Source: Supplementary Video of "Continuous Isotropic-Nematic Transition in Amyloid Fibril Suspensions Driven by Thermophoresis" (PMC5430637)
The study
The authors make amyloid fibrils in vitro from purified bovine β-lactoglobulin (pH 2, 90 °C for 5 h), place the suspension in a microfluidic channel with a heater along one side and a cooler along the other, and test how the fibrils respond to the temperature difference. There are no cells.

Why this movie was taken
It accompanies the measurement of fibril concentration across the channel over time. Fibrils carry the fluorescent dye thiazole orange; grey-level brightness is used as a measure of local fibril concentration. Single panel, widefield fluorescence. The text links it to a 0.5% w/w suspension at an average temperature of 17.8 °C with a gradient of 20 °C/mm across the channel width. The channel is 100 µm wide and 30 mm long; the device is 120 µm thick. The methods give one image every 30 s, but no clock or scale bar is visible, and the movie's exact timing and which edge is hot are not stated.

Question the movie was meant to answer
Does the distribution of fibril fluorescence across the channel change under a temperature gradient, and if so, how and how fast?

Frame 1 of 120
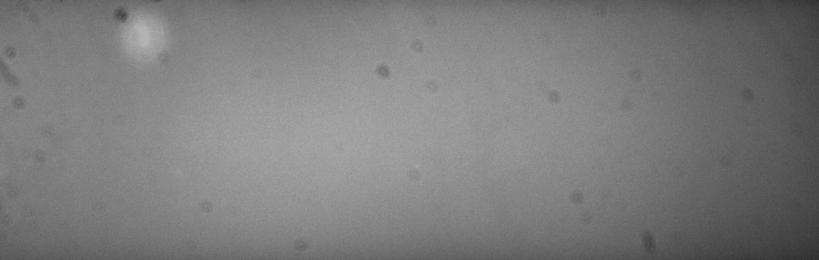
The channel holds amyloid fibrils, long, thin, semiflexible rods. At pH 2 and 90 °C, β-lactoglobulin unfolds and is partly cut into peptides, which stack into cross-β sheets; in other work these fibrils are a few nanometres thick, often micrometres long, and positively charged at this pH. Thiazole orange brightens when binding restricts its internal rotation, so grey level reports local fibril mass rather than single fibrils, which are not resolved here.

The gradient puts only about 2 °C across 100 µm. The experiment asks whether that is enough to make fibrils drift by thermophoresis, driven by their interactions with ions and water at their surface. Brownian diffusion would oppose any build-up, and slow diffusion of such long rods could stretch the response over many minutes.

At this moment the fibrils fill the channel without an obvious enriched band along either long edge, presumably the walls. The broad brighter middle and the dimming toward one end probably reflect uneven illumination, so later changes across the width matter more than absolute brightness. The diffuse bright spot near one long edge may be an out-of-focus fibril aggregate. One frame cannot show whether heating has begun or whether the distribution is already shifting.

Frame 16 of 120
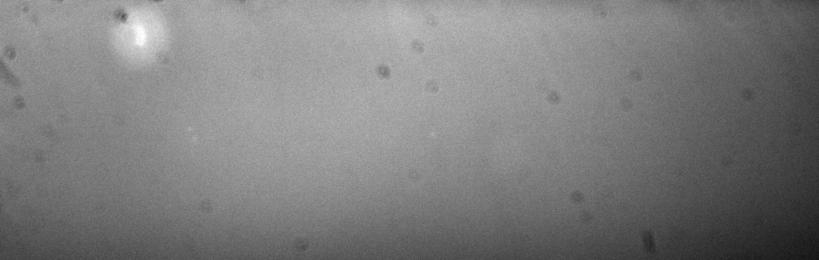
The fibrils have begun to redistribute across the channel: fluorescence falls along the wall opposite the bright aggregate and rises toward the aggregate's side, flattening the original bright middle. The first two frames are nearly identical. At the third frame the aggregate sharpens abruptly and both walls brighten, so focus or illumination probably changed there; from the fourth frame one side gains while the other loses, in every frame. The attached aggregate and one stationary speck hold their places, so stage drift does not explain the tilt. The first one or two steps may include fast heating or dye effects, but 2 °C across 100 µm should settle within seconds, so the slow change that follows fits fibril transport better.

Two faint specks, probably small fibril clusters, creep the same way by about an eighth of the visible width, near 0.03 µm/s if the view spans the channel and frames are 30 s apart. This suggests thermophoretic drift outpacing back-diffusion, although slow flow could also carry them. Which wall is cold is not shown, so the fibrils' preference for hot or cold remains open. The large aggregate does not move, so it is probably attached.

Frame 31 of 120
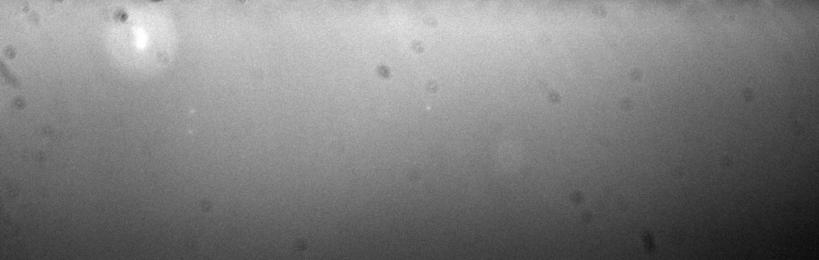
The fibrils keep accumulating on the aggregate's side, where fluorescence now peaks in a band close to the wall, while the opposite half is further depleted. Gain on one side with loss on the other supports redistribution over bleaching, and there is no plateau yet, so drift still exceeds back-diffusion.

Two specks, probably fibril clusters, each move about another tenth of the visible width toward the enriched wall, one passing the stationary speck. If the frames are 30 s apart and the view spans the channel, that is roughly 0.02 µm/s, plausible for thermophoresis in this gradient. Both also shift together one way along the channel and then back, which suggests weak residual flow rather than independent Brownian wandering. Such flow could shuffle fibrils lengthwise but would not by itself concentrate them at one wall.

The fixed aggregate's halo widens, perhaps by gathering fibrils or through defocus. The hot side remains unidentified.

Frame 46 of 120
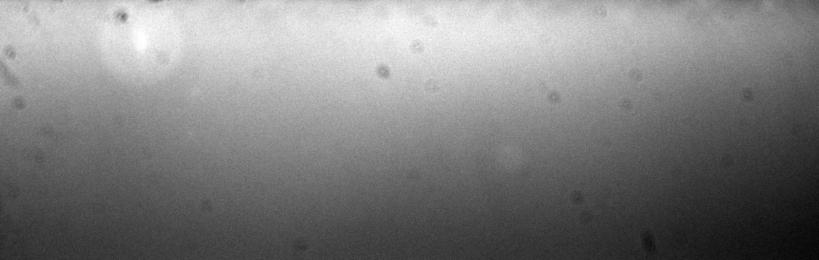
The fibrils continue to concentrate toward the aggregate's side: the band near that wall is brighter, the opposite half is dimmer, and the fall between them is steeper. Because the contrast is still growing, the suspension has not yet reached a balance in which back-diffusion cancels drift.

The two mobile specks, probably fibril clusters, advance only about another 7% of the visible width toward the enriched wall while growing fainter. Their drift, now near 0.016 µm/s on the same assumptions, has fallen to about half its early value as they enter more fibril-rich fluid. Crowding that raises the local viscosity could explain this, though a position-dependent flow could too, and two specks cannot decide. They still sway together along the channel, supporting weak back-and-forth flow superimposed on the crosswise drift.

The stationary speck also fades, while the fixed aggregate's core softens and its halo spreads. Together these favour a focus change, perhaps with some bleaching, over the aggregate gathering fibrils. Neither readily explains the opposite brightness changes at the two sides, so fibril redistribution remains the better reading.

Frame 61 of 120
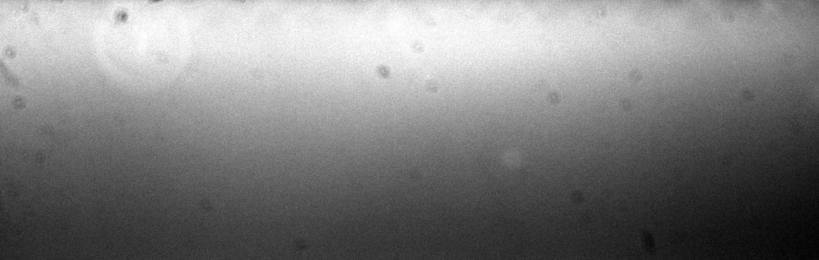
The fibrils keep packing into the half nearest the aggregate. The band there is brighter, and the loss now extends from mid-channel through the depleted half, greatest about two thirds to three quarters of the way across and somewhat smaller at the far wall, which was already the dimmest region. Fibrils are therefore still being supplied from the whole depleted side, and drift still exceeds back-diffusion. At 30 s per frame, about half an hour has passed without a balance, which suggests that these long rods diffuse slowly, perhaps hindered further by crowding. The band is nearing display white, so a later brightness plateau there might not mean that accumulation has stopped.

The two faint clusters can still be followed, but they advance only 4 to 5% of the width, now roughly 0.01 µm/s, as they reach the band's edge. This continued slowing makes resistance from the crowded fibrils more likely, without excluding flow.

The aggregate's core has nearly vanished into a wider ring, while another fixed blurred spot, in the depleted half, becomes smaller and clearer. These opposite changes strengthen the case for a focal shift between objects at different depths, rather than fibril capture. That second spot does not migrate, so it is probably attached to a surface.

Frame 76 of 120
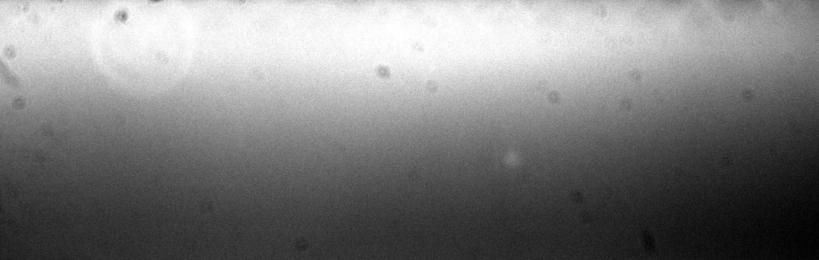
The fibrils are still drifting toward the aggregate's wall faster than diffusion spreads them back. The enriched band brightens further and the depleted side loses about another tenth of its signal, most of it well beyond mid-channel, so the transition between the two steepens again. Because the band is now almost display white, this loss is the safer evidence that transport continues. It is about a third smaller than in the previous interval, so net transport is already slowing.

The two faint clusters have almost stalled at the edge of the band, advancing only 2 to 3% of the width. They have covered a little over a third of the channel since the start without entering the brightest zone. If the dense fibrils hold the clusters back there, the band is no longer an ordinary dilute suspension. A balance of drift and back-diffusion cannot halt a single cluster this smoothly, because diffusion makes individual paths random; crowding or a flow that weakens there would be needed.

The attached aggregate is now mostly a hollow ring, while the fixed spot in the depleted half sharpens further, consistent with continuing focus drift rather than fibril binding.

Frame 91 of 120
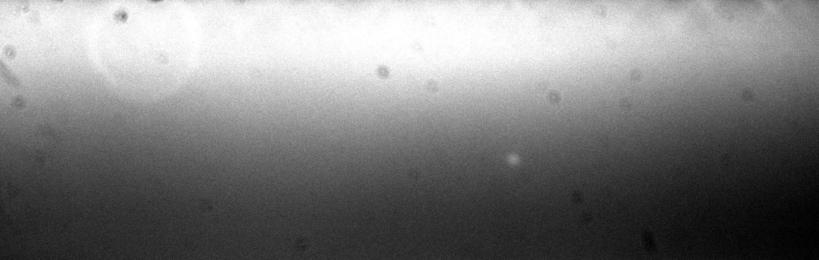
The fibrils' net transport keeps slowing but has not stopped. The enriched band brightens only slightly and its nearly white zone grows a little wider, while the depleted side, where the display is not saturated, still loses about 7% of its signal, far more than the flicker between neighbouring frames. The loss is again about a third smaller than in the interval before. Such steadily shrinking steps are what one expects as the fibril gradient steepens and back-diffusion comes closer to cancelling thermophoretic drift, although saturation hides further gain in the band.

As a rough check, an early drift of 0.02 µm/s balanced over about 30 µm of falling signal implies diffusion near 0.6 µm²/s and settling over some 20 minutes. The observed shrinkage by a third every 7.5 minutes gives a relaxation time near 18 minutes, so the picture is self-consistent if frames are 30 s apart. Balance does not require fibrils to travel wall to wall.

The two clusters fade from view early in this interval, near the band's edge, after almost stalling; whether they leave focus or are hidden by the glow cannot be told. The aggregate's ring widens and the fixed spot sharpens further, so focus drift continues while both stay attached.

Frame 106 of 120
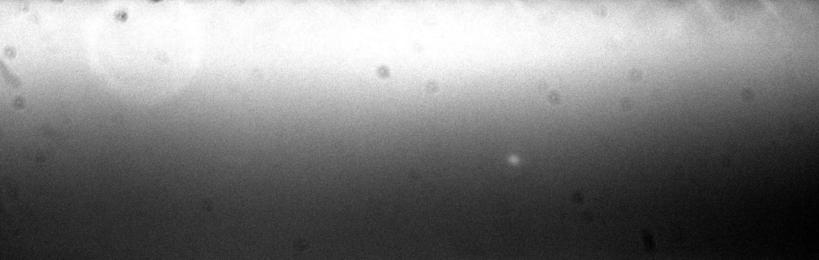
The fibrils are still shifting toward the aggregate's wall, but only slightly. The band's edge brightens a little and the depleted side loses about 5% of its signal, clearly beyond the flicker between frames and a little over half the loss of the previous interval. Net transport is thus approaching a steady state rather than having reached one. Such a state would be dynamic: individual fibrils keep moving, while thermophoretic drift toward one wall is nearly matched by diffusion down the steep concentration gradient.

The continued, if small, gain in contrast suggests the temperature difference is still applied, since diffusion alone should soften the transition. Crowded fibrils in the band may also have become entangled, gelled or aligned, and so slow to spread, as the earlier stalling of the clusters at its edge would allow. The profile cannot separate these, and display saturation still hides small gains in the band.

The attached aggregate's ring fades further and the fixed spot stays put, with no sign of fibril capture. At 30 s per frame, about 52 minutes have passed.

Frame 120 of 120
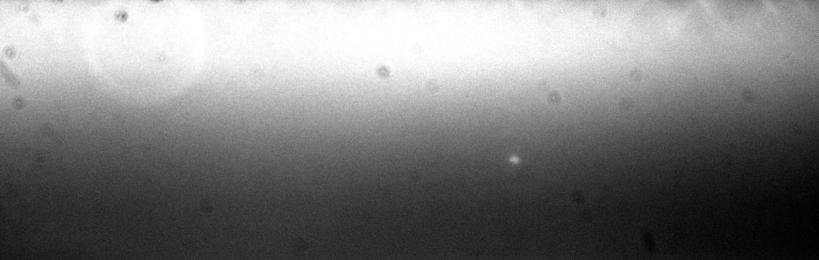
The fibrils' distribution is close to steady by the end. The depleted side still dims by about 3% in this last interval and the band's edge rises slightly, a change small but steady rather than flicker. Extrapolating the decay, roughly 90% or more of the loss across the depleted half is complete after about an hour at 30 s per frame. This agrees with drift and back-diffusion approaching balance, although display saturation, or gelling in the band, could give a similar picture.

Over the whole movie, the fibrils have gone from a nearly even spread to strong enrichment at one wall, first quickly and then more slowly. The average signal of the whole field changes by less than 2%, which favours redistribution over bleaching or dye loss. Thermophoresis explains this best. Heat-driven convection might have helped move the specks I followed, so my drift speed is uncertain, but stirring alone would not concentrate fibrils at one wall. With no unheated control, reversal of the gradient or labelled hot wall, this movie cannot prove the cause or say whether fibrils prefer heat or cold.

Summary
Heat-treated β-lactoglobulin forms long, charged amyloid fibrils, and thiazole orange bound to them reports local fibril mass. A temperature difference can make such rods drift by thermophoresis, while Brownian diffusion opposes any build-up. Times assume 30 s per frame.

At the start the fibrils fill the channel without an enriched wall, and nothing moves between the first two frames. From about frame 4 they shift steadily toward the attached aggregate's side; by about 7 min (frame 16) the tilt is clear, and by 15 min (frame 31) they peak there while the opposite half is depleted. Small specks, probably fibril clusters, creep the same way but slow continuously, almost stalling at the band's edge by about 38 min (frame 76). The band keeps brightening and the depleted side keeps losing fibrils, steepening the transition, in steps that shrink by a third or more every 7.5 min. From about 45 min (frame 91) to nearly 60 min (frame 120) the depleted side still dims by about 7%. Drift and back-diffusion are probably approaching balance, although display saturation hides further gain and gelling in the band could also slow the profile.

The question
Yes, the fibril fluorescence redistributes strongly across the width. Frames 1 and 31 show the even spread becoming a tilt within about 15 min, frame 61 shows a steep transition, and frames 91 and 120 differ only slightly. The response is fastest early and decays smoothly, with a late relaxation time of roughly 15 to 20 min in most of the depleted half, so that about nine tenths or more of the loss there is complete by the end, if the frame interval is right. Opposite changes at the two walls, with a field-wide mean that varies by less than 2%, argue against bleaching alone, and the slow build-up argues against a direct temperature effect on the dye.

The movie answers clearly whether the distribution changes and how it looks, and gives a time course on the depleted side; the band itself is too saturated to time or quantify. It cannot show hot or cold preference, which in other colloids can even reverse with mean temperature (lipid vesicles, PMC5512737), nor prove thermophoresis without an unheated or reversed-gradient control.

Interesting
First, the mobile specks start near 0.03 µm/s and slow smoothly to about 0.006 µm/s, stalling roughly a quarter of the width from the enriched wall, at the edge of the band. The dense fibrils may resist larger clusters, or heat-driven circulation may carry specks only part of the way. Confidence is low, with two specks. Tracking inert tracer beads and sized clusters at several fibril concentrations and depths would test this.

Second, the late profile looks like a broad band with a sharp fall, rather than a gradual decay from the wall. Crowding, gelling or nematic alignment of the rods could shape it; β-lactoglobulin fibrils at pH 2 do pass from an isotropic to an isotropic-nematic state as concentration rises, with slow fibril dynamics emerging (PMC13045426). But saturation may create the apparent plateau. Confidence is low. Unsaturated imaging with a concentration calibration, crossed polarisers and photobleaching recovery would separate these, as would switching off the gradient.

Third, the band is slightly dimmer right beside the wall, already by frame 31, and looks mottled there later (frames 61 to 120). Fibril-rich domains, wall exclusion or dye shortage are possible, but uneven illumination or optical edge effects could explain it, since the field also dims toward this wall at the start. Confidence is very low. Confocal sections and varied dye-to-fibril ratios would test this.

